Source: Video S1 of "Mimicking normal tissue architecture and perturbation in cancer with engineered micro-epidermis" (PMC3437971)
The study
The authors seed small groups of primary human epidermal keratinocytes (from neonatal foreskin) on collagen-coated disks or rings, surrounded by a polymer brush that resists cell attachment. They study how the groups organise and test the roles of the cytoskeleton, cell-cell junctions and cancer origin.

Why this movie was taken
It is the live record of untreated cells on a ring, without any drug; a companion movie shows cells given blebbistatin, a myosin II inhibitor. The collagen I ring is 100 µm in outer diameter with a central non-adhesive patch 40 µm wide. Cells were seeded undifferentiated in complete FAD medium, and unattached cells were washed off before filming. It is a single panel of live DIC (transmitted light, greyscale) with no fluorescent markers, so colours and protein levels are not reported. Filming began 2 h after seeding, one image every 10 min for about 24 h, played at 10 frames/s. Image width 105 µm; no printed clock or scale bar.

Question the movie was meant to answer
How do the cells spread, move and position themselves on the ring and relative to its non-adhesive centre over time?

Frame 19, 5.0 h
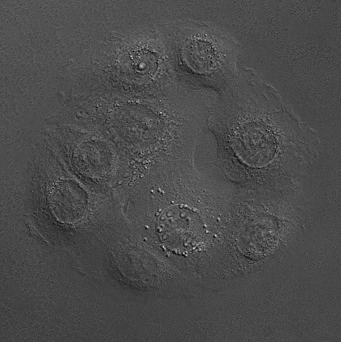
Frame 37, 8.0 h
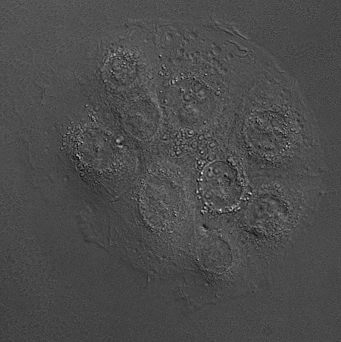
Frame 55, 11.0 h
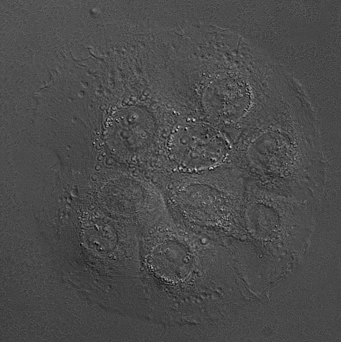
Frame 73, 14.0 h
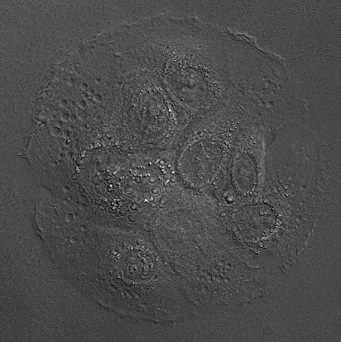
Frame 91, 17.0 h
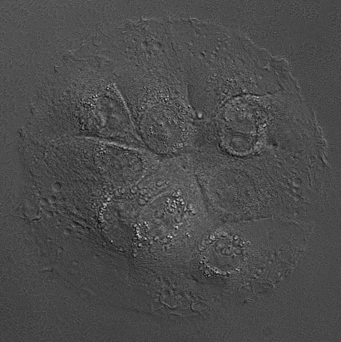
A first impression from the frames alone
One keratinocyte appears to carry a single 2-3 µm refractile body for about 22 h and two turns, acquired as its neighbour joined it. Seen: no comparable body stands out in the uppermost cell at 2.0-3.3 h. By 4.0 h, as the rounded migrating cell makes contact, that cell holds one isolated, highly refractile body. I can pick up a matching body in most sampled frames to 26 h: left at 8 h, bottom at 11 h, lower right at 14 h, upper right at 17 h, upper left at 20 h, then inner. By eye this adds up to about two full turns. Two small round objects lie outside the upper right of the group at 3.3 h. From 9.5 to 14 h the body sits ahead of or inside the nucleus; by 20.5-21.5 h it lies over the nucleus. The notes do not mention it. Inference: it could be an engulfed fragment in a long-lived phagosome, an inherited midbody remnant, a large lysosome or a lipid droplet. If it sits near the centrosome, it may report that cell's polarity. It also gives a natural tracer for cell identity. It is hard to follow near 16.3 h, so continuity is inferred.

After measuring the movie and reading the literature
One speck rides a turning skin-cell group
In one movie, a single bright speck about a micrometre or two wide appeared beside a skin cell's nucleus within ten minutes, just after a similar loose speck drifted by, and then rode with what looks like the same cell for over 22 hours and two turns, although nobody can tell from this movie whether it was inside the cell.

What cannot be settled comes first. This is 1 body in 1 movie. One focal plane without labels cannot show whether the body is inside the cell or on it, its arrival falls between two frames, and the blebbistatin movie could not be opened.

What is seen: a small bright body can be followed from 3.5 to 26 h, in 136 of 136 frames. An automatic linker run backward agrees in all 136; run forward it is lost at frame 89, where cells overlap, and agrees in 79. Random points refined in the same way are weaker in 130 of 136 frames; six frames narrowly fail that test, and a few granules elsewhere can be equally bright. The body makes 2.12 counter-clockwise turns and the hand-marked nucleus 2.06. Its bright lobe is about 1 µm wide, giving a body of about 1-2 µm, without change over time.

Arrival is earlier and more sudden than reported. Nothing near that nucleus exceeds contrast 0.17 in any of frames 1-9; at frame 10 the body measures 0.29. The neighbour has not yet made contact, so contact is not the source. At frame 9 a loose speck of the same width, with a defocused ring, floats about 30 µm away; both are absent at frames 8 and 10. It is the only such small speck flagged in the outer background of 145 frames. The match was noticed afterwards and the speck is less bright, so identity is inferred.

The carrier is less certain than the body. At frames 25, 84 and 87 it lies nearer a neighbour's nucleus. By eye the original nucleus can be followed through the overlap, and the body is beside it again from frame 98, but a temporary change of carrier is not excluded.

The best explanation is ordinary: debris landed on the cell and was kept, on the surface or after uptake. An in-cell droplet or lysosome is the main alternative. A midbody remnant is unlikely because reported ones are 0.2-0.6 µm. The polarity-marker idea fails, since the body both leads and trails its nucleus.

The source paper's four main figures, supplement text and the passages read do not mention it. Keratinocytes are already known to take up particles and hold them near the nucleus. What remains is one long record of one particle, useful as a cell tracer but not a new principle. A z-stack or a membrane-impermeant dye would decide inside from outside.

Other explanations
1. Outside particle that only sticks to the upper surface or lies in a cell-cell cleft: about 30% (part of the 70% above). For: instant perinuclear position; at boundaries at frames 24-28 and 80-96, up to 16 µm from the nucleus. Against: kept through folding and overlap at 84-90.
2. Body formed in the cell (droplet, lysosome, vacuole), or a granule entering focus: about 20%. For: faint granules on the same nuclear edge at frames 8-9; many strong granules elsewhere. Against: 0.17 at most to 0.29 in one step, no growing precursor, fixed size.
3. Midbody remnant, including a captured secreted one: about 5%. For: such remnants are internalised and kept. Against: reported 0.2-0.6 µm; no division noticed near this cell in frames 1-10.
4. Handed over from the rounded neighbour on contact: under 2%; body is present before contact.
5. More than one body in turn, or a linking error: about 5%. For: forward linking fails at 89, weak frames 86-88, 143-144. Against: backward linking 136 of 136.
A separate question, whichever origin: a temporary or lasting change of carrier at 80-96, about 15%.
Centrosome or polarity marker: not supported; projection on travel +14.4 to -5.1 µm.

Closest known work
Nearest: PMC10739166 (opened passages): keratinocytes take up melanosomes and retain them near the nucleus. Same: particle kept perinuclear in keratinocytes. Differs: many pigment organelles, XB2 cells fixed at 48 h. 
PMC2486324 (opened): freshly isolated human epidermal keratinocytes carry out phagocytic killing of Candida. Same: cell type. Differs: no tracking of one particle.
PMC2699028 (opened): 2 µm InlA beads enter MDCK and Caco-2 cells in 23-32 min. Same: size, epithelial. Differs: engineered ligand.
PMC6695441 (opened): 21 of 21 normal tissue lines engulf dead cells; skin cultures were fibroblasts. Differs: whole cells.
PMC6639393 (opened) and PMC7994562 (opened): midbody remnants internalised; 0.2-0.6 µm.
PMC11390485 (abstract only): hair follicle stem cells clear dead cells.
Left as new: only the 22-h record of one particle through two turns of a ring, n = 1. No new principle.

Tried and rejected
Acquired on neighbour contact: rejected, body precedes contact. Present from 2 h: no comparable blob in 9 of 9 early frames. Broken at 16.3 h: body seen in frames 85-89 and backward linking holds, but forward linking fails at 89. Random-seed null: beaten in 130 of 136 frames, not in 6. Private ownership from nuclear distance: failed at frames 25, 84, 87; rests on identifying nuclei by eye. Always ahead of the nucleus: rejected. Threshold diameter 0.9 µm: unreliable, replaced by FWHM. Splices or large focus jumps: none seen in frame differences. Control movie: could not be opened.

